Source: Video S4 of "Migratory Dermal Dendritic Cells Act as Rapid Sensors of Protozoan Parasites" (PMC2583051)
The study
The authors use intravital two-photon microscopy in the ear skin of living, anaesthetised CD11c-YFP mice to film how skin dendritic cells behave in resting tissue, after drug or LPS treatment, and after injection of Leishmania major parasites.

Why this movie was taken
It shows one representative dermal dendritic cell in CD11c-YFP ear skin with no treatment named in the caption. It appears to be the control for a companion movie of a cell after systemic pertussis toxin, an inhibitor of Gαi protein-coupled receptors. Dendritic cells express cytoplasmic YFP (yellow). Each frame is a maximum projection of a 21 µm stack. The red square is a software mark on the cell centroid and the red line is the centroid's track over the observation period; neither is fluorescence. The methods give one stack every 30 s, but no clock is printed and the interval of this clip is not stated separately. The white bar is presumably a scale bar; its length is not given for this movie. Single panel.

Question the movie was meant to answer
What do the position and shape of a dermal dendritic cell do over time in this skin?

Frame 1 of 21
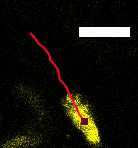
The dermal dendritic cell is a sentinel of the skin: it samples the collagen-rich dermis for microbes and can carry antigen to the draining lymph node. CD11c-driven YFP fills its cytoplasm, so the signal reports the cell's shape and position but not its activation or its actin. In other work, dendritic cells in three-dimensional matrix crawl in an amoeboid way, with actin pushing the front and actomyosin squeezing the rear, needing little integrin adhesion. Chemokine receptors that signal through Gαi can steer and sustain this crawling, which is why an untreated cell is the reference for pertussis toxin. The movie asks whether a resting cell stays put or travels, and how its shape changes.

At the start, this cell is elongated rather than star-shaped, with no long dendrites resolved, as expected of a cell polarised for migration. YFP is densest at the end away from the plotted path and thinner at the broader end facing it, so the latter is probably the leading side, with the thicker cell body behind. The track is already drawn in full, extending well over a cell length along nearly the cell's own axis, so it forecasts directed travel not yet seen. Fainter YFP nearby probably belongs to other CD11c-expressing cells, dimmer or only partly within the stack.

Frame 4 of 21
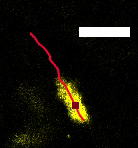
The dendritic cell is crawling, and the end facing the path does lead, as guessed from its shape. Its centre advances by about a third of a cell length in three intervals, roughly 90 s if stacks are 30 s apart. A small fluorescent speck beside it stays put, so this is migration rather than tissue drift.

The two ends take turns. The rear draws in first while the front gains little, then the front sends out a narrow, dim protrusion. Finally that tip stalls while YFP fills and widens the region behind it and the rear pulls up again, leaving the cell slightly shorter. This probably reflects actin polymerisation pushing the front into a gap in the matrix, followed by myosin II contraction squeezing cytoplasm forward, though neither is labelled. The blunt rear follows without a visible tail, which fits weak adhesion. The cell keeps one front and one axis, so its polarity is stable so far.

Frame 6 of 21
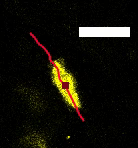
The dendritic cell resolves a forked front and speeds up, its centre advancing about 0.4 of a cell length in two intervals, compared with about a third in the previous three. The front had two short lobes. One extends quickly through a narrowed neck while the other stays nearly in place as a shoulder, so the cell commits to one route with only a slight bend in its axis. Probably one lobe found a passable gap between collagen bundles, though the matrix is not visible here.

The front moves most in the first interval, stretching the cell; the rear then catches up as the front slows. YFP fills the new front and the former shoulder becomes the widest part, consistent with cytoplasm being driven forward, plausibly by myosin II. The rear now tapers rather than staying blunt, but leaves no trailing fibre, so adhesion still appears weak. A dim neighbouring cell also shifts while the speck stays put, suggesting that this cell is not alone in moving.

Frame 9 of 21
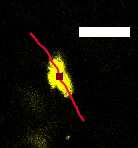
The dendritic cell slows and explores before moving on, its centre advancing about a fifth of a cell length in three intervals. At first the centre barely moves while the front, filled a moment earlier, becomes broad, dim and ragged and spreads sideways. It then resolves into two faint prongs while the rear draws up. Finally YFP fills the front as a single blunt tip on one side and the other prong's tip pulls back, so the earlier commitment to one route was only temporary.

The dim front is probably thin, actin-driven protrusions testing gaps between collagen bundles, though a front tilting out of the stack would look similar. The rear advances more than the front, leaving the cell shorter, broader and brighter, as expected if rear contraction packs cytoplasm forward. A side shoulder stays nearly in place while the narrower rear draws up toward it, perhaps held by an obstacle or a transient adhesion. Polarity survives this pause: no new front forms at the rear.

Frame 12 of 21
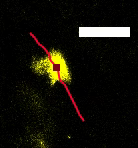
The dendritic cell opens a second front on its flank, close to the existing one, and becomes two-fronted while its centre advances about a fifth of a cell length in three intervals. Most of that advance comes first, as the old front broadens and a faint bud appears beside it. The centre then nearly pauses while the bud grows into a broad, dim lobe at a steep angle to the axis. The old front stalls, thins, then refills with YFP without advancing, so neither front has won.

The lateral lobe is probably an actin-driven protrusion into another gap, still thin and little filled; a dim neighbour overlapping in projection is less likely, because the lobe grows out continuously from the flank. The rear keeps shortening, so contraction appears to continue while direction is undecided. The rear ends in two short spurs, one at the shoulder that had stayed in place, which supports a local hold there. The single axis seen earlier is thus loosening, although front and rear remain distinct.

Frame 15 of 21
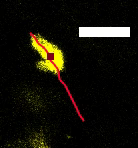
The dendritic cell settles the contest between its two fronts: the older one wins and the flank lobe is withdrawn, while its centre advances about a third of a cell length in three intervals. At first both fronts grow. The lobe's outer part fills with YFP into a knob behind a narrow neck, so it took in cytoplasm and was more than a thin probe. The older front is not held back by this: it advances in every interval, first spreading dimly, then narrowing and bending toward the track. In the last interval it fills and lengthens again as the lobe shortens sharply toward the body. That drawing-in supports the lobe belonging to this cell.

In other work, dendritic cells at a channel junction send protrusions into several paths, then withdraw all but one, using local microtubule loss to trigger contraction in the losers [PMC7265309]; something similar may empty this lobe, but neither is labelled. Migrating leukocytes also use the nucleus to gauge pore size [PMC12307229], so the neck may mark a tight gap, though no nucleus is visible to test it. The two rear spurs disappear, so any hold there has released. The lobe's remnant now lies nearer the rear as the body moves past, and the cell is elongated again along one main axis.

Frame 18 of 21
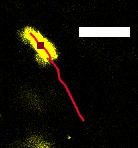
The dendritic cell finishes absorbing the losing flank lobe and crawls on as a single-fronted cell, its centre advancing about 0.3 of a cell length in three intervals but slowing throughout. The first interval gives the largest share, when the lobe shrinks to a stub near the rear. Some of that shift in the centre may be cytoplasm returning to the body, but front and rear both move forward in the same interval, so the cell is also crawling.

The remaining front then sends out a narrow tip, which stops gaining ground, fills with YFP and becomes blunt as a dim fringe spreads from its side. This repeats the extend-then-fill cycle and probably marks renewed probing. The rear is drawn up without a trailing fibre, again suggesting weak adhesion.

Finally, a dim bulge widens on the rear flank, on the side of the lost lobe and over the spot in the tissue where the lobe's base had been; YFP there had almost gone one interval earlier. It may be a new thin protrusion into the same gap, or cytoplasm pushed outward by rear contraction; a single frame cannot decide. The main axis and leading end are unchanged, so polarity still holds.

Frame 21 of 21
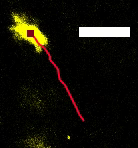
The dendritic cell speeds up again and ends with a forked front, its centre advancing about a third of a cell length in three intervals, mostly in the last two. The front first spreads a very dim lobe to one side while the centre barely moves, then broadens into a ragged fan. YFP finally enters two pointed prongs as the side lobe disappears, repeating the explore-then-fill cycle, probably actin-driven probing followed by cytoplasmic flow.

The rear-flank bulge briefly fills as a rounded lobe at the spot the lost lobe's base had occupied, and the rear makes no progress meanwhile. It then narrows to a spur and is drawn up as the cell moves off. Refilling the same place suggests that the tissue there offers an open gap or a brief hold; cytoplasm squeezed out by rear contraction is also possible. The bulge never leads, so it does not challenge the cell's polarity.

Over the movie, this resting-skin cell travels almost two of its lengths, in about 10 min if stacks are 30 s apart. Its path stays nearly straight despite repeated branching, so its polarity is durable while its shape is not. Whether Gαi signalling sustains this needs the toxin comparison.

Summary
A dermal dendritic cell crawls through the dermis probably in an amoeboid way: actin pushes out a front, then contraction moves cytoplasm forward and draws up the rear. Only cytoplasmic YFP is seen, so this machinery is inferred. Times assume 30 s per stack, the interval on the clock of the study's wider view of untreated dermis.

From 0 to 2.5 min (frames 1–6), the elongated cell advances fastest, extending one lobe of a forked front. From 2.5 to 5.5 min (frames 6–12), it slows to less than half that speed, shortens and widens, and grows a second front on its flank. By 7 min (frame 15), the older front, which kept advancing, has won and the flank lobe is shrinking. By about 8 min (frame 17), the lobe is absorbed. At 8.5–9 min (frames 18–19), a bulge refills the site of the lobe's base, then is withdrawn. By 10 min (frame 21), the cell has accelerated modestly and forked again. Its centre has moved almost two starting cell lengths along a nearly straight path. The rear follows without a long trailing fibre, consistent with weak adhesion. A nearby speck barely moves, arguing against tissue drift.

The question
The movie answers clearly for this cell: its position keeps shifting in one general direction, with brief pauses, while its shape changes repeatedly. The centre moves almost two cell lengths, and net displacement is nearly as long as the track. Frames 1, 6 and 21 show the travel; frames 12 and 15 show the two-fronted shape and its resolution. The leading end remains leading throughout.

The answer is partial for resting skin generally. This is one cell, chosen as representative, followed for about 10 min in projection, so movement in depth is hidden. The movie cannot show whether a chemokine guides the cell or whether Gαi is needed. In the companion clip, the toxin-treated cell still changes shape and shifts its centre, but turns back and ends near its starting point after 62 frames. That fits a loss of persistence, but it is one cell against one.

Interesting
1. The centre nearly pauses several times (frames 6–7, 8–9, 10–12 and 17–19), mostly while a front spreads dimly, fills or splits. Competing fronts may divide the actin machinery, or a tight matrix gap may block the body. The association is loose, because the two-fronted cell speeds up in frames 12–14 and the fan-fronted cell moves fast in frames 19–20. Filming an F-actin reporter, a nuclear label and second-harmonic collagen together, across many cells, would separate these.

2. The later path bends slightly, by roughly 10–15°, toward the side of the withdrawn flank lobe, and the cell briefly refills the site of that lobe's base as its rear passes. A losing front might still bias steering, or both fronts could follow local collagen, a lasting gap or a shared cue. Confidence is low, with one event. Comparing branch side with later turning in many cells, in three dimensions, would test it; randomised pairing would give the chance level.

3. Fronts often spread as dim, ragged protrusions before filling with YFP, suggesting probing followed by cytoplasmic flow. The sequence recurs, and the cell's total YFP does not drop when the front dims, so confidence is moderate; tilting in depth is less likely but not excluded, because the brightest pixels are saturated. A membrane label with volume imaging, plus local myosin II inhibition, would test whether contraction drives filling.

